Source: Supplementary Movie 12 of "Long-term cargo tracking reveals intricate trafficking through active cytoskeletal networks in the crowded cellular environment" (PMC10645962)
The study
The authors use interferometric scattering (iSCAT) microscopy, which needs no label, to follow many vesicle-like cargos at once inside living COS-7 cells (monkey kidney fibroblast line).

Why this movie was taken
To follow a few closely spaced cargos in a live cell fed 20-nm fluorescent polystyrene beads, which are taken up into vesicles. Left: iSCAT, apparently the time-differential version, in which still objects cancel out and a moving cargo appears as a dark spot (earlier position) beside a bright spot (later position). Right: fluorescence, where bright spots are beads. Many cargos carry no bead and so show only on the left. The blue dot on the right is not explained in the available text; it may be a tracking mark. The printed clock starts at 199.9 s; the last frame has a black right panel and no clock. The frame interval and the length of the white scale bar are not stated.

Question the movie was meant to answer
How do neighbouring cargos move over time, relative to each other and along their route?

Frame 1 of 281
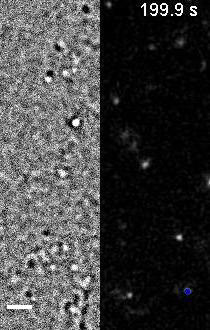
This strip of living COS-7 cytoplasm is crowded with vesicle-like cargos, probably including endosomes and lysosomes, since the cell has been fed beads that enter by endocytosis. In such cells, kinesins generally carry cargos outward along microtubules and dynein carries them inward, while myosins act on actin. Runs alternate with pauses as motors detach, compete or meet obstacles such as filament crossings, ER and other cargos. None of these tracks or motors is labelled here, so their part must be inferred from cargo motion. The experiment asks whether close neighbours move independently, follow one another along a shared route, or hold each other up.

At 199.9 s transport is already under way but uneven. A few cargos in the upper half have made clear displacements, giving well-separated dark and bright spots, while a denser group in the lower part produces many overlapping signals, as expected where several cargos shift close together. The quiet areas between them are not necessarily empty, because stationary cargos cancel out. Beads mark only a scattered handful of compartments, and their brightness differs, perhaps reflecting bead load or focus. One frame gives short displacements only; it cannot yet show sustained runs, shared tracks or which way the cell centre lies.

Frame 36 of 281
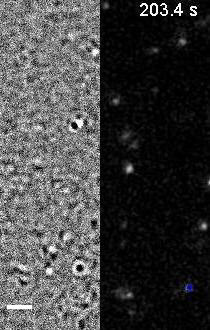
Neighbouring cargos are behaving individually, each switching between pausing and running. One bead-carrying compartment stays almost still for nearly 3 s, then within about 0.6 s runs slightly more than one scale-bar length, leaving its old position empty. Such an abrupt, directed release fits motors engaging a filament after a tether or obstacle gives way, and is too sudden for its earlier jitter. Another bead moves sideways, advances toward the dim cluster beside it, then comes back, which suggests opposing motors trading control or a switch between filaments. Most other beads hold position, so the cytoplasm as a whole is not flowing.

Among unlabelled cargos, the strongest scatterer, in the upper half, never falls quiet yet goes nowhere: it keeps shifting at nearly one site, as expected for a vesicle that is tethered or caged. The dense lower group also keeps shifting. Because each image is a difference between successive moments, a cargo wandering in place naturally alternates between dark and bright, and a ring around a dark centre need not mean vertical movement. If the tracking mark follows a cargo, that cargo has only crept.

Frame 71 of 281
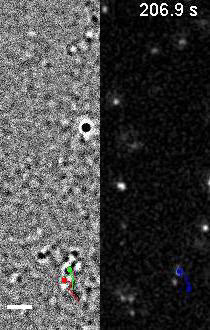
A group of close neighbours in the lower region now breaks into directed motion together. The bead-carrying cargo under the mark barely creeps until about 205.7 s, starts by 206.3 s, then covers roughly two-thirds of a scale bar by 206.9 s. Two other marked cargos in the unlabelled view have trails heading broadly the same way, one close behind the other, so the earlier picture of purely individual behaviour no longer fits here. Whether one of these is the bead carrier is unclear. They are probably using one microtubule or a close bundle; a tether between them, or movement of the filament itself, could also explain it. Most other beads hold position, arguing against bulk flow.

Elsewhere, transport remains individual. The bright bead beside the dim cluster advances toward it, reverses by 205.1 s, runs about a scale bar back by 205.7 s, then nearly stops, consistent with opposing motors exchanging control. A strongly scattering cargo in the upper half probably also runs sideways, then partly returns.

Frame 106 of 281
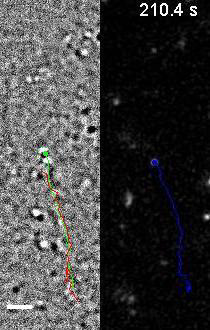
The close neighbours now make a long run in convoy, but one companion drops out. A dimmer bead compartment trails the bead carrier by about 0.6 bar until 207.9 s, then peels off sideways by nearly a bar within 0.4 s. The leading unlabelled cargo, almost halted at 207.5–207.8 s, then roughly doubles its average speed, from 0.9 to 1.6 bars per second. The lost companion may have been a drag on the others, though the timing could be coincidence. The paper's supplement describes a directed cargo trimer that dissociates, which fits.

The leader covers nearly five bars in 3.5 s and the follower retraces its gently bending path, most likely using microtubule motors. If the bar is 1 µm, the leader averages about 1.4 µm/s, plausible for kinesin or dynein; neither can be assigned. The leader–follower gap varies between about 0.4 and 0.7 bar, so a rigid tether is less likely.

From about 209.1 s a thin line, at times over two bars long, flickers along the path behind the convoy. None showed there before or ahead of it. The pair may be drawing out a membrane tubule, as kinesins do from lysosomes in other cells (PMC10203878), or disturbing their track. The bead compartment beside the dim cluster moves over a bar in roughly the opposite direction, then partly returns; most others stay put.

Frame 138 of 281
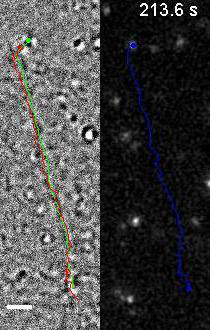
The convoy continues its run without a pause, adding more than four scale bars in 3.2 s, at 1.2–1.8 bars per second. Such persistence fits teams of microtubule motors on each cargo, because a momentary detachment of one motor need not stop it. Near 211.8 s the pair passes within about half a bar of an unlabelled cargo that had been waiting beside the route, without slowing, so a close neighbour is not necessarily an obstacle. The leader swings sharply sideways from about 213.0 s, followed by the follower and the bead carrier near the same place. They are probably following a bent microtubule or switching at the same filament crossing.

The follower closes from about 0.65 bar behind at 210.5 s to 0.3–0.5 bar by 210.8 s and mostly stays close. The gap is therefore elastic: a loose link, or two motor-driven cargos on one track, fits better than a rigid bond. The bead's nearly constant offset from the follower suggests it sits inside that cargo, though panel alignment is unknown.

Behind the convoy, the thin line along the route lengthens and flickers at 210.8–211.3 s, over two bars at a time, so a filament or tubule now lies moving where the cargos have passed. Another bead compartment shuttles, ending nearly a bar away in roughly the opposite direction.

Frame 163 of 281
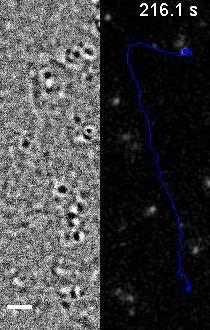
The convoy clears the bend without pausing, and then the run ends. Leader and follower turn the same sharp corner about half a bar apart, and the bead carrier covers roughly 2.3 bars sideways at 1.2–1.7 bars per second until about 215.3 s. On the way it passes one bead compartment that has held its place since the start, without slowing, but it stalls about 0.6 bar from a second such compartment and slips back about 0.2 bar by 216.1 s. The resting neighbour could be an obstacle or a docking partner, but a filament end, a crossing or opposing motors would look the same.

The bead keeps its offset from the follower until the follower's marker vanishes, strengthening the idea that it sits inside that cargo. Its continued fluorescence shows the carrier has not been lost; lost iSCAT tracks may reflect crowding, or weak signal once motion stops. The leader is last marked at 215.3 s. Unmarked cargos keep shifting near that spot, so it may be held there too, but this is unclear.

The thin line that formed behind the convoy persists, up to about two bars long. Its lower part lies on the route, and a shorter piece runs inside the corner. A filament or membrane tubule is probably shifting there. The shuttling bead compartment advances over a bar, then partly returns.

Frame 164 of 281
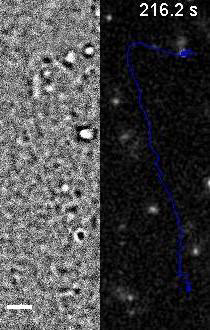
The bead carrier stays stalled at the end of its run: in about 0.1 s it shifts by no more than its jitter, while most other beads hold position. The interval is too short to tell a lasting stop from a brief pause.

Inside the corner of the abandoned route, an elongated structure nearly one scale bar long reverses its contrast along its length, its dark line becoming bright in almost the same place. In a difference image, this means it left its place briefly and came back within about 0.2 s. Moving as one piece suggests a flexing microtubule or membrane tubule; a row of separate cargos is less likely. Passing motors or cytoplasmic fluctuations could bend it, but neither is resolved.

Several strong scatterers, including two near the stalled carrier, also turn from dark to bright almost in place. Cargos do this throughout the movie, so it marks ordinary wandering within a small space, as for tethered or caged vesicles, and gives no evidence of a run or of vertical movement.

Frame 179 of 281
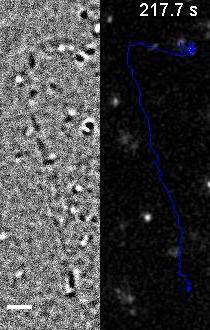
The bead carrier is still held at the end of its run 1.5 s later. It wanders over about half a bar and back, coming within about 0.4 bar of the bead compartment resting beside it, but makes no new run. That is expected if it is loosely tethered or caged, or pulled by motors in opposition. So this is a sustained pause, not a momentary hesitation.

Along the abandoned route, several thin segments now line up over about four bars. At 217.5–217.7 s the longest clear stretch, about two bars, lies almost exactly on the path traced earlier by the leader in the same iSCAT view, and another segment turns a corner resembling the convoy's bend. A row of cargos would fit less well than one long structure. It may be the convoy's microtubule, or a membrane tubule lying along it; neither is labelled.

Traffic elsewhere stays individual. A bead compartment near the start of the route stays put until 216.7 s, then shifts almost one bar toward the route, dimming as if leaving focus. The strong scatterer in the upper half keeps reversing contrast nearly in place, as confined wandering would produce.

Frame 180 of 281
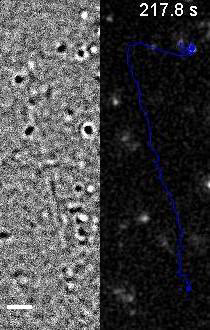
The bead carrier remains held at the end of its run, moving within its earlier jitter in about 0.1 s, so nothing suggests its motors have restarted.

The thin structure along the route is probably still flexing, with movement now in a different part of its length. The dark segments in the upper half have largely faded, a short crosswise piece has gone from dark to bright almost in place, and a faint line now shows below it. Because still objects cancel, fading need not mean that part has disappeared. This fits a bending microtubule or membrane tubule, though the new line is close to noise.

Several strong scatterers reverse contrast nearly in place, some to dark and one near the top to bright. This happens at the same rate throughout the movie, so it reports ordinary confined wandering of separate cargos and no special event. The bright bead compartment in the lower half shifts no more than 0.2 bar away from the route and dims, too little to call a run.

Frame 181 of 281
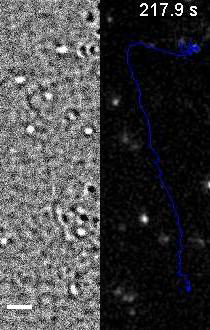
The bead carrier is still held, although it shifts about 0.25 bar outward, away from the corner, to the edge of the ground it has explored. One such step in 0.1 s is more like slack in a tether or cage than a new run.

Elsewhere the cargos mostly stay confined. Across the strip, many scatterers that were dark turn bright almost in place, while bright ones near the top and in the lower group turn dark. Cargos that wander about a fixed point do this from one image to the next throughout the movie, so it needs no common cause. Stationary bead compartments show no shared brightening, which argues against a sudden change of focus or a wave of movement through the cytoplasm.

One cargo just above the lower group may be an exception: its paired spots suggested a half-bar step, and now only the later position is dark, as if it has moved on, though its destination is unclear. Part of the thin structure along the route flips to bright, as a filament or tubule swinging back would.

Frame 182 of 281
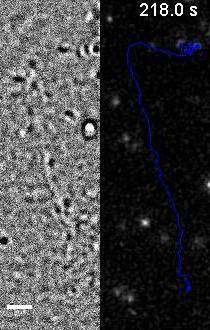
The bead carrier is still held: it stays at the outer edge of the ground it has explored, shifting less than 0.1 bar, with no run, consistent with a loose tether or opposed motors.

Along the abandoned route, the thin structure is now a nearly continuous, gently curved line over one and a half to two bars, following the path the leader traced earlier. Such length, and its place on that path, support one microtubule or membrane tubule over a row of cargos. Dark spots beside it may be cargos attached to or pushing it, though a single frame cannot show this.

Several scatterers, bright a moment ago, turn dark in place, and the strong scatterer in the upper half stays bright with a broad dark ring. These are ordinary signs of confined wandering, and one image cannot separate sideways from vertical movement. The cargo above the lower group leaves little signal; it may have stopped, so my suggestion that it moved on is weak.

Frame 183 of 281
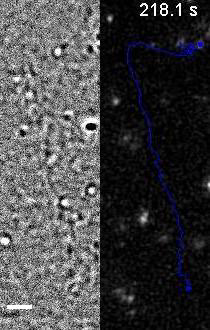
The bead carrier is still held but edging outward: its marker moves about 0.15 bar to a point slightly beyond the ground it had explored, farthest from the corner. After two similar outward shifts in the last 0.3 s, this suggests that its tether or cage yields, or that motors pull weakly. The total, about 0.4 bar, is too little to call a restart.

Most cargos around it probably also stay put. Several scatterers that were dark turn bright almost in place, while the strong scatterer in the upper half turns from bright to dark, the alternation expected of confined cargos. Two nearby cargos reverse the order of their dark and bright spots, which suggests small steps out and back, as expected for tethered or caged vesicles.

The thin line along the route largely fades. It may simply have paused, since a still filament or tubule would cancel out. The bright bead in the lower half elongates and shifts about 0.2 bar, too little to call transport.

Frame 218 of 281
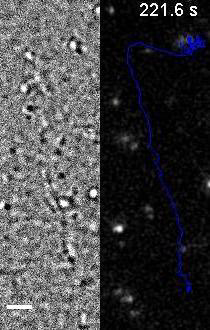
The bead carrier is still trapped more than 6 s after its run ended. It stays at the outer edge until about 219.9 s, then wanders back toward the corner, exploring only about one bar in all without re-entering the route. This fits a loose tether, a cage or opposing motors, and shows that reaching the outer edge was not the start of a new run.

Two bead compartments in the lower half do move, independently. The bright one shifts about one bar away from the route in steps, then by 221.6 s turns and moves about 0.7 bar back toward the convoy's starting end. Its dimmer neighbour stays put until about 219.9 s, then covers some 0.8 bar in 0.5 s in roughly the convoy's direction before nearly stopping. These divergent bursts suggest local motor engagement rather than bulk flow.

Thin segments recur along and beside the route, recently near the lower cargos, consistent with a flexing filament or tubule. The strong scatterer keeps shifting in place; its blank in this frame lasts only one image, as when a wandering cargo happens to match its previous position.

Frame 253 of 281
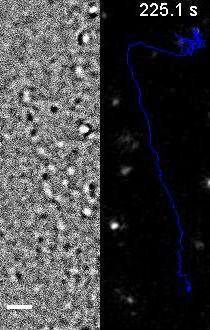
The bead carrier is still confined almost 10 s after its run ended. It drifts back toward the corner until about 222.8 s, returns outward by 223.9 s, then pokes roughly 0.2 bar beyond its explored area. A nearby scatterer broadly shifts with it and may be the same cargo. This favours a yielding tether or cage over a rigid anchor.

The dim bead compartment in the lower half, probably the same one throughout, now becomes the most mobile. It moves about 1.1 bars to the abandoned route within 0.6 s, shuttles some 0.6 bar back and forward beside it, then leaves sideways in steps, ending nearly two bars from its start. It may briefly use the convoy's track, with opposing motors alternating, before switching to a crossing filament. Its bright neighbour only wanders about half a bar, so the two are not coupled.

The bead compartment near the route's start also moves off sideways. The strong scatterer in the upper half keeps shifting but stays confined.

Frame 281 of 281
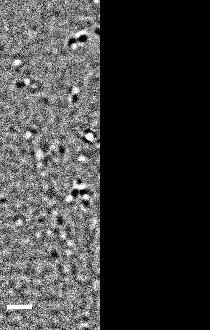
The bead carrier stays confined to 227.8 s, about 12.5 s after its run ended. Its marker mostly revisits ground already explored, so its pause far outlasts the final sideways run. The last frame has no fluorescence, so whether it escapes is unknown.

Transport continues around it without freeing it. The bead compartment below the dim cluster runs about 1.1 bars to the abandoned route by 225.6 s, then about one bar alongside it in the convoy's direction by 226.0 s. It steps aside by half a bar, returns to the route by 227.1 s, then crosses to its other side and lingers about half a bar away, near the dim cluster. That fits brief use of the same track, with switching or opposing motors. The bright bead compartment shifts about 0.9 bar the same general way, smearing at 226.0 s as if moving during exposure. The one near the route's start returns sideways and lingers there.

From about 226.2 s, several unlabelled neighbours near the middle shift close together, with contrast pairs in a row and then a tangle. They may share a filament or jostle at a crossing. Shared routes thus coexist with individual stops.

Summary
Motors, probably kinesins or dynein on microtubules, carry vesicle-like cargos through crowded COS-7 cytoplasm; neither motors nor tracks are labelled. At first most cargos paused, jittered or shuttled individually. From about 206.3 s, a bead carrier and two tracked unlabelled cargos left the dense lower group. The bead carrier is probably the follower of that pair, because it kept a nearly constant offset from it. A dimmer bead compartment trailed them, then peeled off sideways at about 208.0 s, just as the pair sped up. The pair ran on along nearly one path, turned a sharp corner at about 213.0–213.6 s without pausing, and continued sideways. From about 209.1 s a thin moving line showed along the route behind them. The bead carrier covered about 12 to 13 scale bars, then stalled near 215.3 s about 0.6 bar from a resting bead compartment. It stayed confined for about 12.5 s, to the last fluorescence at 227.8 s, wandering about a bar. The leader's fate is unknown. Other bead compartments made short independent bursts, some near the abandoned route, while most held position, arguing against bulk flow.

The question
The movie answers partly. Neighbouring cargos can travel together: frames 71–163 show leader and follower tracing nearly the same path, about 0.3–0.7 bar apart, and turning at the same place. Frame 138 shows this best. Proximity does not impose shared motion, however: one companion leaves the convoy early (frame 106), the pair passes a waiting cargo without slowing (frame 138), other neighbours move separately (frames 218 and 253), and the bead carrier stalls (frames 163–281) while nearby traffic continues. The convoy is one example. The movie does not show whether its members share one microtubule, are tethered or ride a moving filament, nor what stopped the bead carrier, and the loss of both unlabelled tracks leaves the convoy's ending unresolved.

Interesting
1. Convoy members start nearly together, keep close but varying spacing and take the same corner, while a third compartment drops out as the others accelerate. They could be loosely linked, as in organelle hitchhiking known from fungi (PMC9882315), or follow one bent track independently. The paper's supplement describes a cargo trimer that dissociates, which fits. Shared routing is fairly certain; linkage, and any drag from the third cargo, are guesses. Two-colour tracking with labelled microtubules, and testing whether spacing exceeds chance, would help.

2. The bead carrier stalls abruptly beside a resting compartment, then explores a small, yielding region for about 12.5 s. Docking, a filament crossing, a loose tether to ER or actin, or opposing motors could hold it. The confinement is clear; the cause is not. Imaging microtubules, ER and actin at the stall site, or acutely inhibiting dynein or depolymerising actin, could separate these.

3. Thin moving lines, often about two bars long, lie along the route from 209.1 s to the end. They were absent there before the convoy came and absent ahead of it, but present behind it. The convoy may draw out an endosomal or ER tubule, or its passage may set the track flexing. The timing is well supported; the identity is not, because still objects vanish in this view. Simultaneous tubulin and ER labelling, with non-differential iSCAT, would test this.

